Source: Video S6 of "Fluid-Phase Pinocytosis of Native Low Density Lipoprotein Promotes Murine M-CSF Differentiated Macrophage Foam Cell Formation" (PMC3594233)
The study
The authors grow macrophages from mouse bone marrow with the growth factor M-CSF for about a week, and use inhibitors and mutant mice to ask how these cells take up LDL and accumulate its cholesterol. One candidate route is macropinocytosis, in which membrane ruffles close to form large fluid-filled vacuoles (macropinosomes).

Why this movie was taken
It is one of a set comparing drug vehicle with several inhibitors. Wild-type (C57BL/6) macrophages were pretreated for 30 min with 100 nM wortmannin, an inhibitor of all classes of PI3-kinase, without serum or M-CSF. They were then given fresh serum-free medium with M-CSF (50 ng/ml) and wortmannin, and filmed during this treatment. Single panel, phase contrast, 20X objective, 37°C; no fluorescent marker. One image every 10 s for 30 min (180 images; the file repeats some frames). No clock or scale bar in the frames.

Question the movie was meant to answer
With wortmannin present, what do the cell edges and any vacuoles do after M-CSF is added, and is there macropinocytosis?

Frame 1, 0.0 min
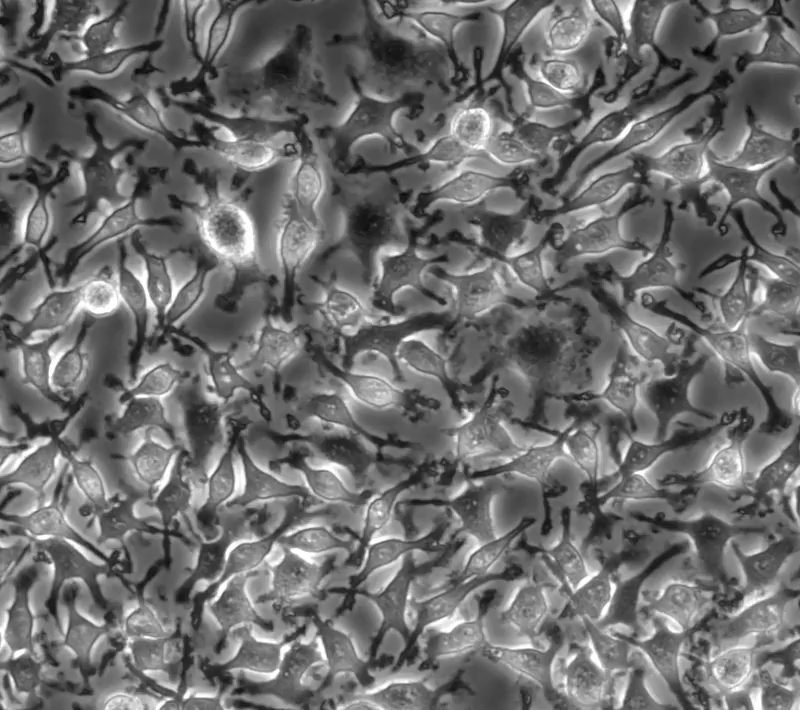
These are mouse macrophages grown from bone marrow, a dense, adherent population that samples its surroundings by drinking medium. In macrophages generally, M-CSF binding to its receptor, the tyrosine kinase CSF1R, activates Rac-driven actin assembly, which raises sheet-like ruffles at the cell margin. Some ruffles curl into cups and seal, trapping fluid and dissolved cargo such as LDL in macropinosomes, which appear phase-lucent before they shrink and move inward. PI3-kinases matter at two steps in other work: class I makes PIP3, which helps cups close, and class III (Vps34) makes PI3P, which helps vacuoles mature. Wortmannin blocks both, so the test is whether M-CSF can still drive ruffling, closure, or neither.

At this first time point the cells are attached and polarized, mostly spindle-shaped or stellate, with thin, phase-dark processes ending in ragged, knobby tips, some looped. Those tips could be small ruffles or retraction remnants; only motion will tell. A few cells are broadly flattened, and a few are rounded and phase-bright, probably loosely attached, dividing or dying. Cell bodies show nuclei and small granules, but I see no clear population of large lucent vacuoles. That fits little macropinocytosis so far, though 30 minutes without M-CSF could explain it as well as wortmannin could.

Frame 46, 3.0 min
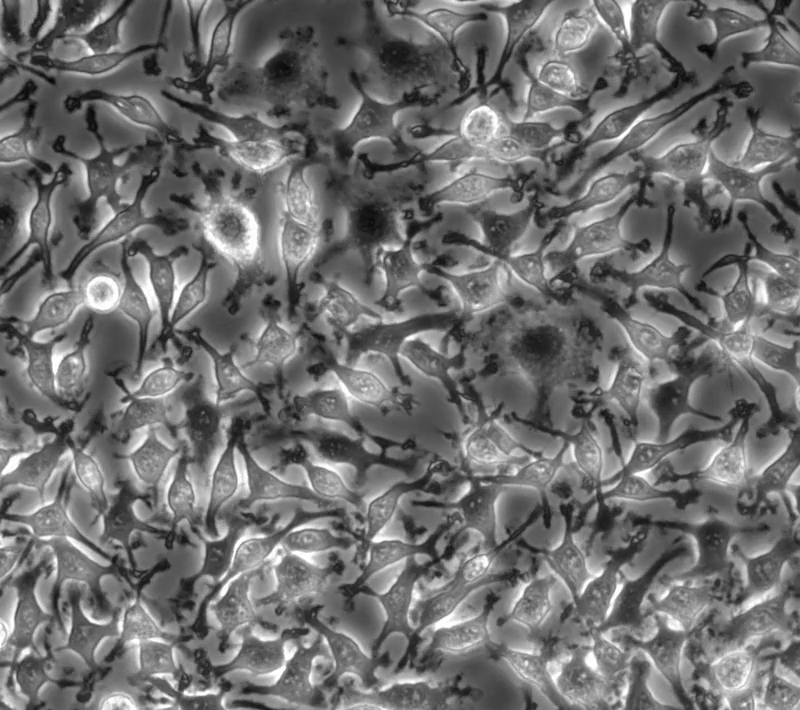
The macrophages keep remodelling their edges with PI3-kinase blocked, so the actin machinery that raises ruffles is running. The knobby tips left open earlier are mostly active small ruffles rather than inert retraction remnants: they fold, split and re-form from one half-minute to the next, while most cell bodies and process shafts hardly move. One stellate cell draws its body into a more compact, phase-bright shape within about a minute, probably by local contraction.

Some tips curl into small loops with paler centres, but these change or vanish at the tips. I see none clearly becoming a lucent vacuole that travels inward, and cell bodies gain no obvious large vacuoles. This fits other macrophage work in which a different PI3-kinase inhibitor, LY294002, spares ruffling but blocks cup closure (PMC4310286, PMC8355319), probably through loss of PIP3. Three minutes may be too early for vacuoles to accumulate, however, and without a pre-M-CSF baseline the ruffling cannot be credited to the growth factor.

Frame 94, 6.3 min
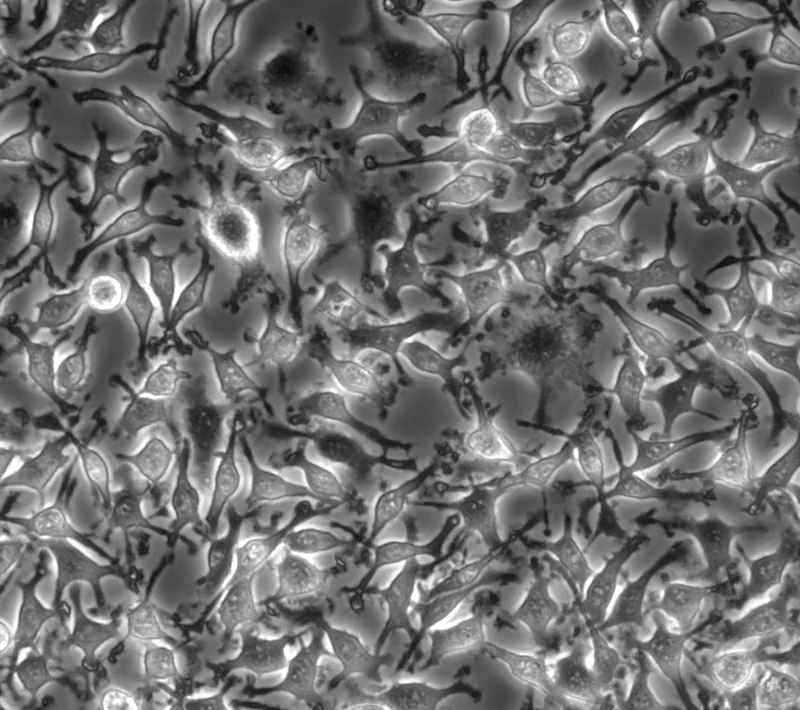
The macrophages keep building and dismantling ruffles, so six minutes of M-CSF with PI3-kinase blocked has neither stopped actin assembly at their margins nor filled them with macropinosomes. Process tips repeatedly fan, curl and collapse within about half a minute. Several now end in small pale-centred loops, but these stay at the tips, which suggests folds or open cups rather than sealed vacuoles.

One cell at the edge of the cell-free gap sends a thin, translucent sheet from its flank at about 4.7 min, which breaks into dark folds by about 5.4 min. The rounded, bright-rimmed space it spreads into has lain beside the cell since 0.0 min and is probably medium enclosed between neighbours, not a vacuole. A better vacuole is the single small, round, bright spot at the base of another cell's process. It too has been there since the first image, so it may have formed before M-CSF was added.

Some cells also change shape: a ruffled cell across the gap compacts and brightens, probably by contraction, and one of a stacked pair pulls away and sends out a hooked process. Motility therefore persists. Failed cup closure remains the likeliest block, though phase contrast could miss small vacuoles.

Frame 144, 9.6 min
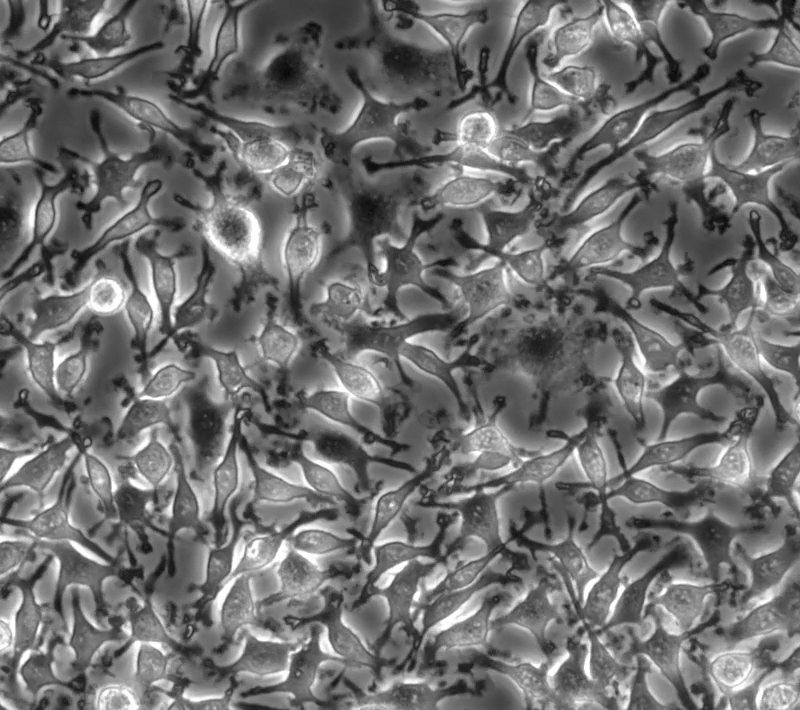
The macrophages keep cycling ruffles through assembly and collapse nearly ten minutes into M-CSF with PI3-kinase blocked, but these ruffles rarely, if ever, resolve into vacuoles. The cell beside the gap gathers its folds into a dark, knotted ruffle at its tip by about 7.1 min, and this keeps changing shape in the gap. The rounded pale space along its flank stays where it was, as expected of medium held between neighbours rather than a macropinosome. A forked process tip likewise loses its enclosed space and becomes a plain stalk, and another tip's bright-centred loop is gone by 9.6 min. This supports a block at closure, though fluid could still enter in vesicles too small to resolve. The one small vacuole present from the start, at the base of another cell's process, is still there, so a vacuole can survive without PI3-kinase once it exists.

One elongated cell now has a bright oval spot over its body, which could be a vacuole or an overlying fold.

Cell contraction is reversible: the cell that compacted across the gap has spread again with a ruffled border, while the hooked process elsewhere has withdrawn into a compact, ruffled cell.

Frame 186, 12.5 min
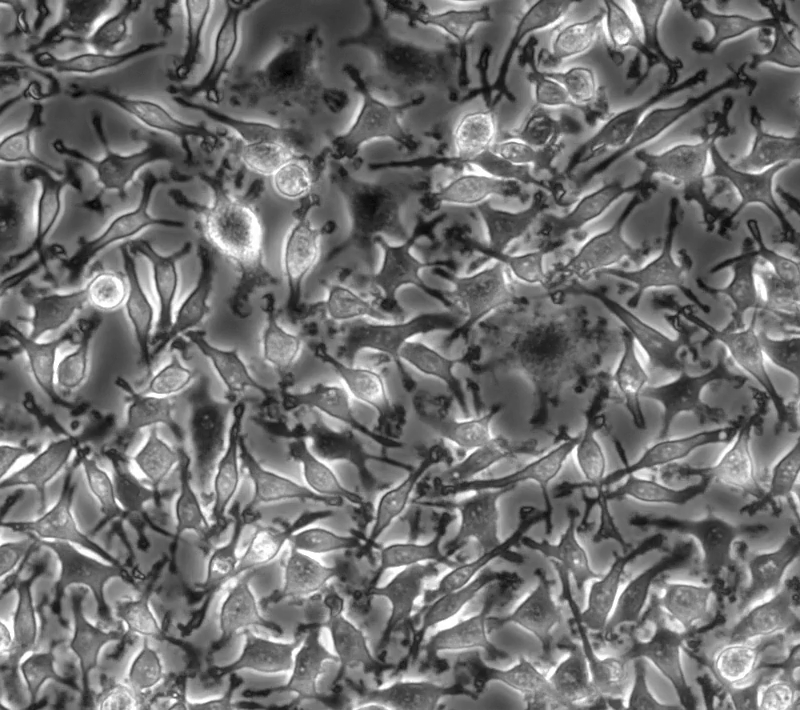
Two ruffling cells now appear to seal small macropinosomes, so with PI3-kinase blocked vacuole formation is rare rather than absent. One spindle cell's process tip holds a pale-centred cup at 10.3 min. The cup rounds into a bright disc by about 11.1 min, is briefly obscured by folding ruffles, and by 12.1-12.5 min is a crisp, round, bright vacuole inside the shaft, clear of the ruffles and starting to move toward the body. Beside the gap, curled loops pile up at another elongated cell's tip and subside by 12.5 min. Next to them a small, round, bright spot appears in a neighbouring spindle cell at about 11.5 min and persists. Residual PI3-kinase activity or a bypass route could explain these few closures; most loops still collapse at the tips.

The bright oval noted over another elongated cell loses its outline within half a minute, so it was more likely a fold than a durable vacuole. That cell's body later turns compact and phase-bright. A neighbour gains a small, bright-centred rounded feature from about 11.1 min, an unresolved candidate.

Shape change continues too: the compact, ruffled cell that had withdrawn its hooked process rounds into a smoother, bright sphere, probably through cortical contraction and weakened adhesion. Most neighbours stay spread, so this is not a population-wide collapse.

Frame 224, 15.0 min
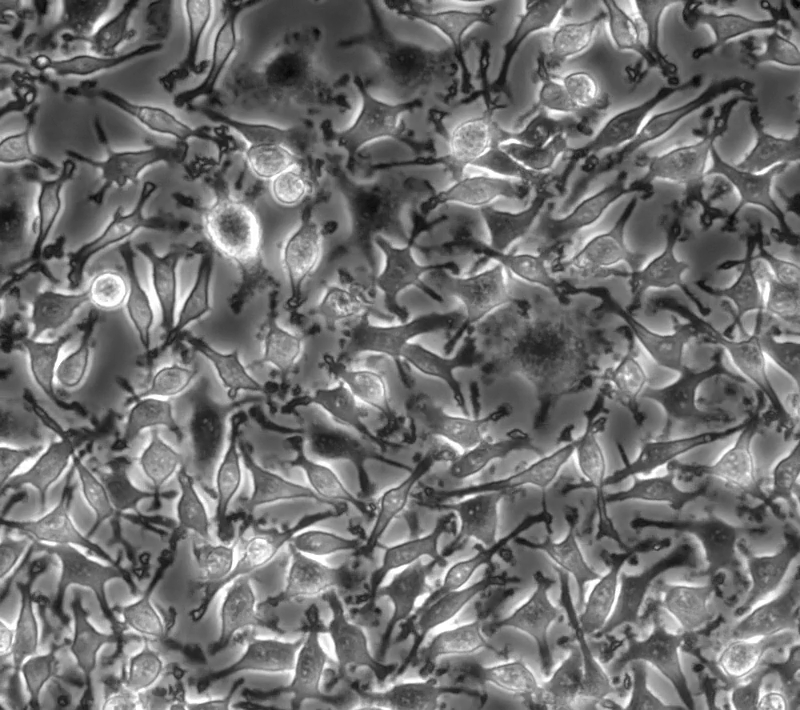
Halfway through the recording, the macrophages still ruffle vigorously, and the two small vacuoles that formed earlier survive, so a few cells can hold captured fluid even with PI3-kinase blocked. The clearer one travels down its process toward the cell body by about three of its own diameters between 12.1 and 14.7 min, becoming slightly smaller and fainter, as macropinosomes do when they move inward. The other stays as a round spot in its spindle cell beside the gap.

Most ruffles still capture nothing that lasts. Beside one elongated cell's tip, a bright-edged loop stands out at 14.2-14.6 min and is gone by 15.0 min, with no vacuole seen moving inward, which fits a fold or a cup that reopened. The bright-centred feature in the compact neighbour now looks more like part of a granular cell body, which rounds up and then broadens. The elongated cell beside it stays rounded and bright, then dims slightly, probably as it begins to flatten again.

Contraction and spreading are occurring in different cells: one polygonal cell rounds up, while a slender one beside the cell-free gap widens into a folded sheet. A stellate cell also raises a broad curved margin around a pale area by 14.6 min. It is probably a sheet or open ruffle, but whether it persists will be a useful test.

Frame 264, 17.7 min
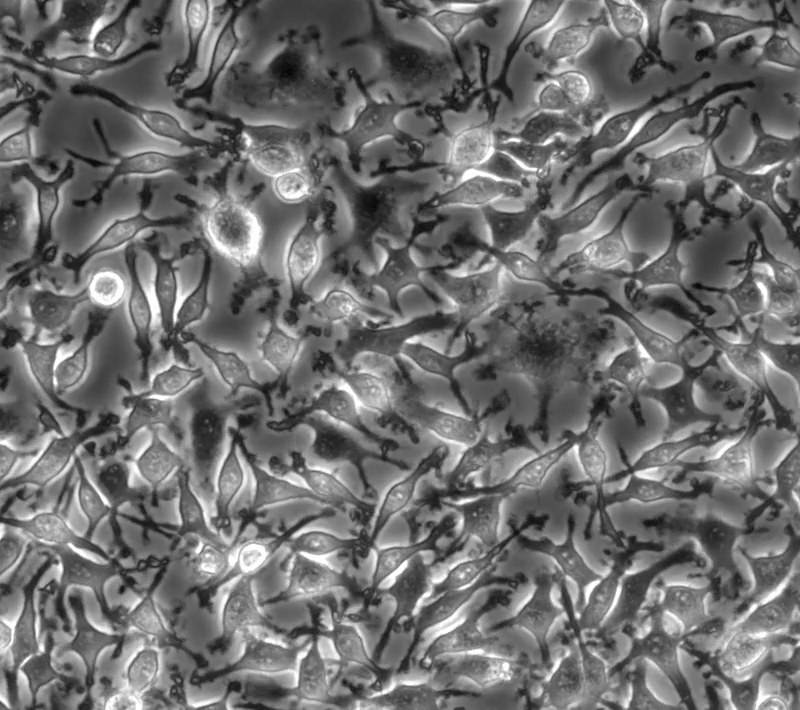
The macrophages keep turning over ruffles, and only an occasional one leaves a small, lasting vacuole, so fluid capture with PI3-kinase blocked remains sparse. The vacuole that moved down its process is still a round, bright spot there, joined by a smaller one by 17.7 min. Another bright spot sits at the base of a ruffling tip from about 15.8 min, and one appears in a broad, thin cell edge at about 16.4 min, after a dark ruffle beside it has subsided. All stay well below the size of a nucleus.

Most attempts still fail. An elongated cell sends out a short process whose tip forms a pale-centred loop by 15.9 min; within a minute it becomes a cluster of dark folds that stays at the tip. The broad curved margin near a stellate cell has also lost its rounded outline by 17.7 min, favouring a transient sheet or open ruffle. In one oval cell, small, bright spots gather at one end from about 16.9 min; these could be small vacuoles or overlying folds.

The bright elongated cell did not continue flattening as I suggested; its body rounds and brightens again and stays compact. Across the gap, the cell that had re-spread stretches into a spindle that reaches into the free space, so migration as well as contraction continues.

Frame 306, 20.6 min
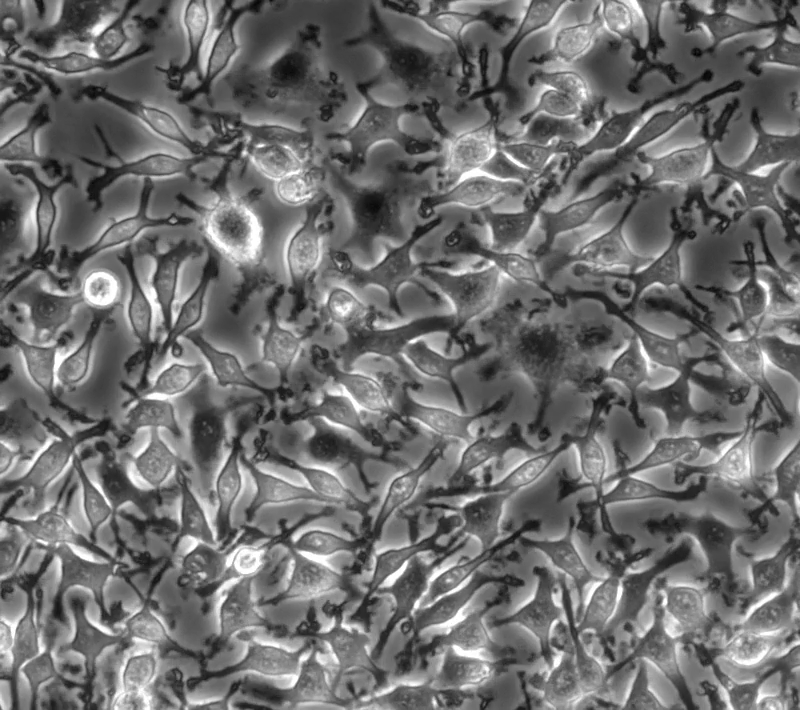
The macrophages still assemble ruffles without accumulating large vacuoles, so 20 minutes of M-CSF has not overcome the block to fluid capture in most of them. A flat, phase-dark cell shows this well: a thin, folded sheet appears beside it by 18.2 min, breaks into separate ruffles within about a minute, and leaves curled loops near its edge at 20.6 min. A sheet that folds but does not seal fits loss of the PI3-kinase signal for closure, though the frames cannot show PIP3.

The exceptions remain few. The vacuole in the spindle cell's process can be followed, smaller and fainter, to about 20 min, roughly eight minutes after it rounded up, so it was captured fluid rather than a passing fold. The spots in two other cells fade by about 19 min. The bright spots at one end of the oval cell are fewer but still visible at 20.6 min, so small vacuoles remain possible there.

Some compact cells re-spread: the granular neighbour of the persistently bright cell loses its brightness and flattens, raising small loops, and the lower cell of a bright, touching pair dims from about 19.1 min. Another cell rounds and brightens between 20.1 and 20.6 min. Adhesion and contractility are therefore still being adjusted cell by cell, which argues against general toxicity as the reason vacuoles are scarce.

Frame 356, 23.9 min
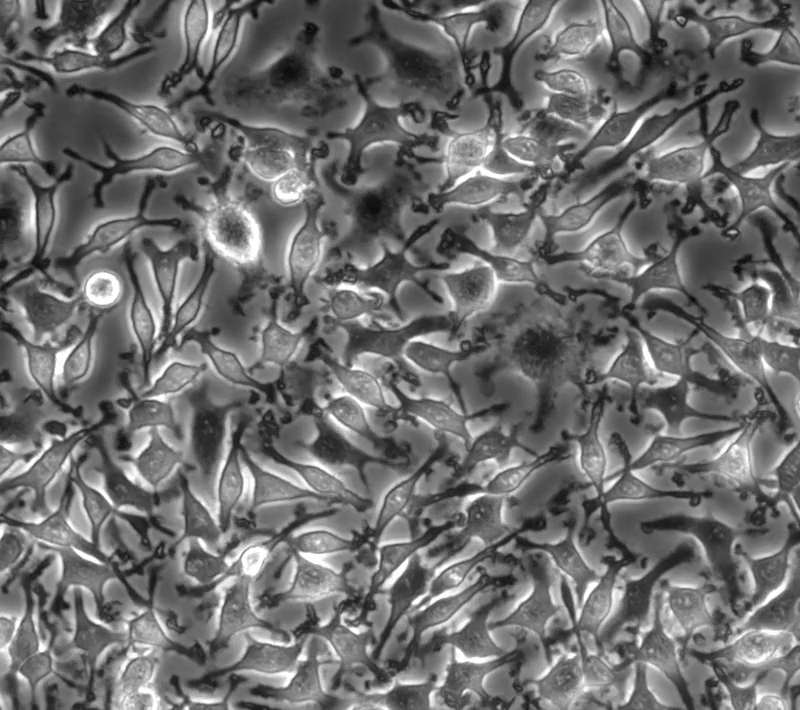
The macrophages still build ruffles that mostly unfold instead of maturing into vacuoles, nearly 24 minutes into M-CSF with PI3-kinase blocked. The clearest test is beside a cell in the crowded lower region: a small bright loop at 21.1 min becomes a larger, bright-edged ring with a pale centre by 21.7 min, much like a closing cup. The ring is lost between one image and the next, ten seconds later, and by 22.2 min only curved folds remain, which then break into separate dark ruffles at the margin. The membrane can therefore curl around medium, but this cup probably failed to seal or reopened soon after sealing; phase contrast cannot tell which. A rare contrast is a thick, dark process in which a small, round, bright spot stays inside the shaft from about 21.4 min while ruffles come and go beside it, so it is probably a sealed vacuole.

The cell that rounded and brightened at 20.6 min dims from about 21.7 min and flattens with looped ruffles, so its contraction was brief. The lower cell of the touching pair did not keep re-spreading: it brightens again and is compact at 23.9 min. Both suggest adhesion and cortical tension remain adjustable.

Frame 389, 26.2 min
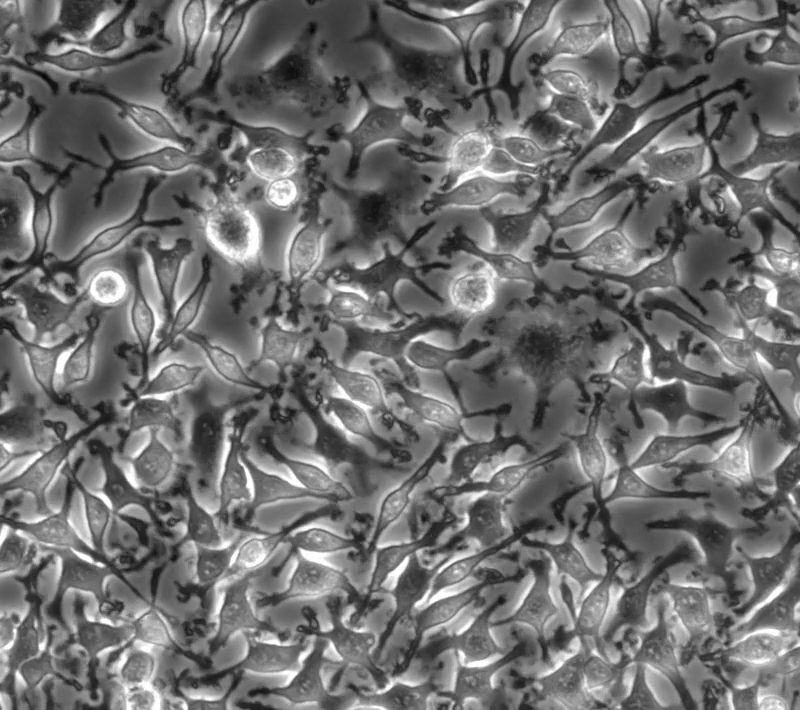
The macrophages still raise ruffles that turn over at the margin without visibly filling with large vacuoles, so 26 minutes of M-CSF has not restored obvious fluid capture with PI3-kinase blocked. One process tip carries a small, bright-centred loop at 23.9 min that is a dark knob by 24.3 min, with no vacuole moving inward. Nearby, dark folds crowd a pale space between processes and form bright-edged curls by 26.2 min; these look like open folds, but their fate is unknown.

One cell draws in a ruffled lower border by 24.3 min, and its compact body then shows persistent pale granularity. Small vacuoles are possible, though granules or overlying membrane fit equally well.

A polygonal cell beside the large flat one rounds into a bright sphere, mostly by 25.1 min, probably through cortical contraction and reduced adhesion. Conversely, a compact cell in the crowded lower region dims and elongates by 26.2 min, so rounding and spreading still occur cell by cell.

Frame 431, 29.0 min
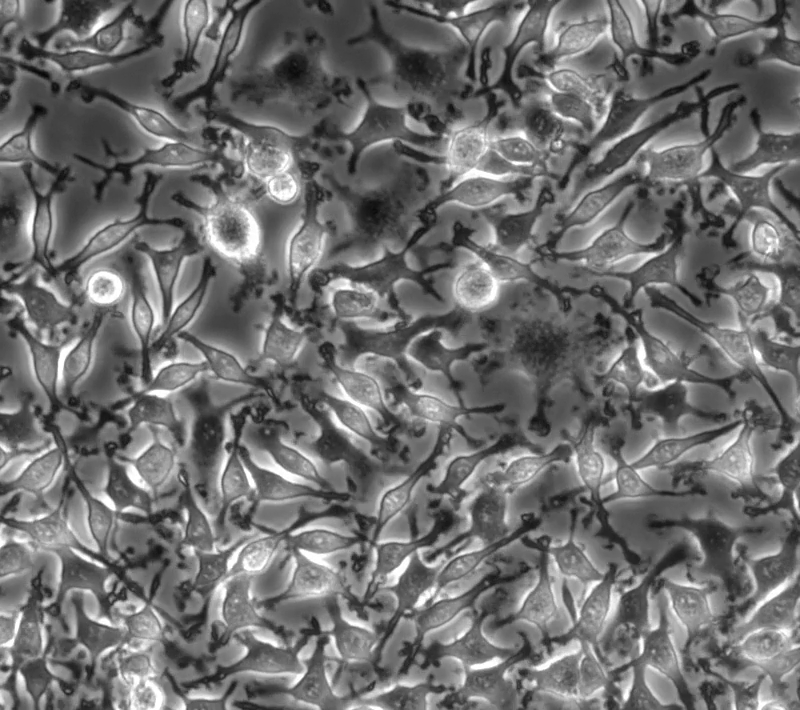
The macrophages are still ruffling at 29 minutes without filling with large vacuoles, so with PI3-kinase blocked, M-CSF has produced only rare, small vacuoles rather than general fluid capture. The bright-edged curls left open at 26.2 min lose their rounded outlines within about a minute and become shifting dark folds, which suggests open membrane rather than sealed macropinosomes. A nearby cell's process tip forms a loop at 28.0 min that turns angular by 28.5 and is gone by 29.0, with no vacuole seen moving inward. Fresh ruffles also project into the adjacent gap and twist into loops, so actin assembly is not running down. One thick process shows a small, round, bright spot beneath its ruffles at 29.0 min, a possible late vacuole.

One compact cell beside that gap rounds and brightens, with curved lines over its body by 29.0 min; these are probably folds, though vacuoles are possible. The upper cell of the touching pair dims and becomes ruffled, probably re-spreading. For most ruffles the likeliest block remains cup closure or early vacuole stability, but without a marker, small vesicles could be missed.

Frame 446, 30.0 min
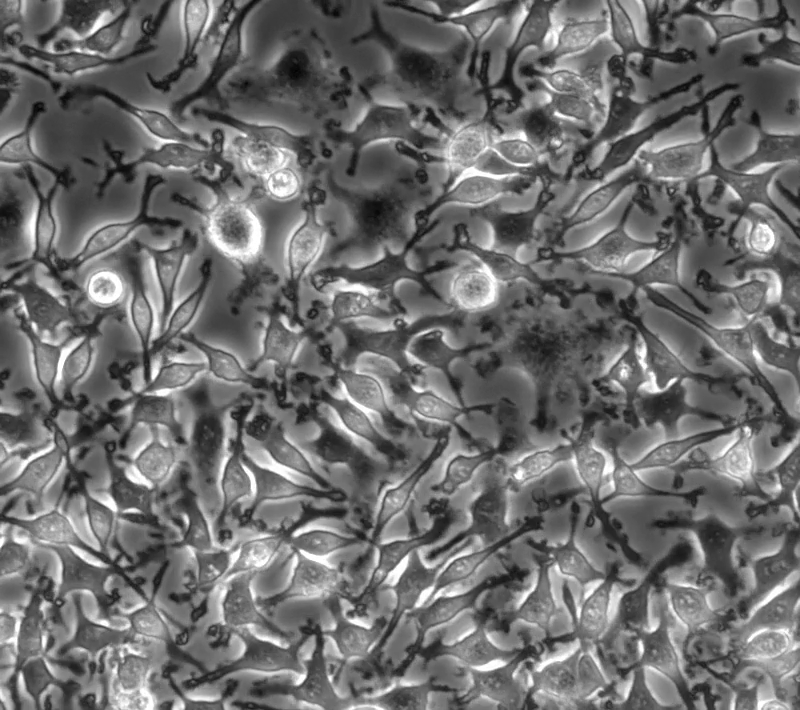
The macrophages end the recording still ruffling but without obvious large vacuoles: with PI3-kinase blocked, membrane protrusion persists while durable capture of fluid is limited to the few small vacuoles seen earlier. Between neighbouring spindle cells, ruffles crowd into a dark, folded cluster by 29.7 min and thin out by 30.0, leaving no lucent vacuole that I can follow into either body. Another cell's tip folds into a lobed, looped cluster, and a spindle cell raises a thin, fan-shaped sheet by 30.0 min, so actin assembly is still active.

The compact cell with curved lines becomes smaller and brighter as the lines lose their form, favouring folds over stable vacuoles. The upper cell of the touching pair continues to become irregular and ruffled, probably re-spreading.

Failed cup closure or very early vacuole loss fits best for most ruffles, probably through missing PIP3; the exceptions mean the block is not complete. This movie alone cannot assign that to wortmannin without the vehicle control, nor exclude LDL entry through unresolved vesicles.

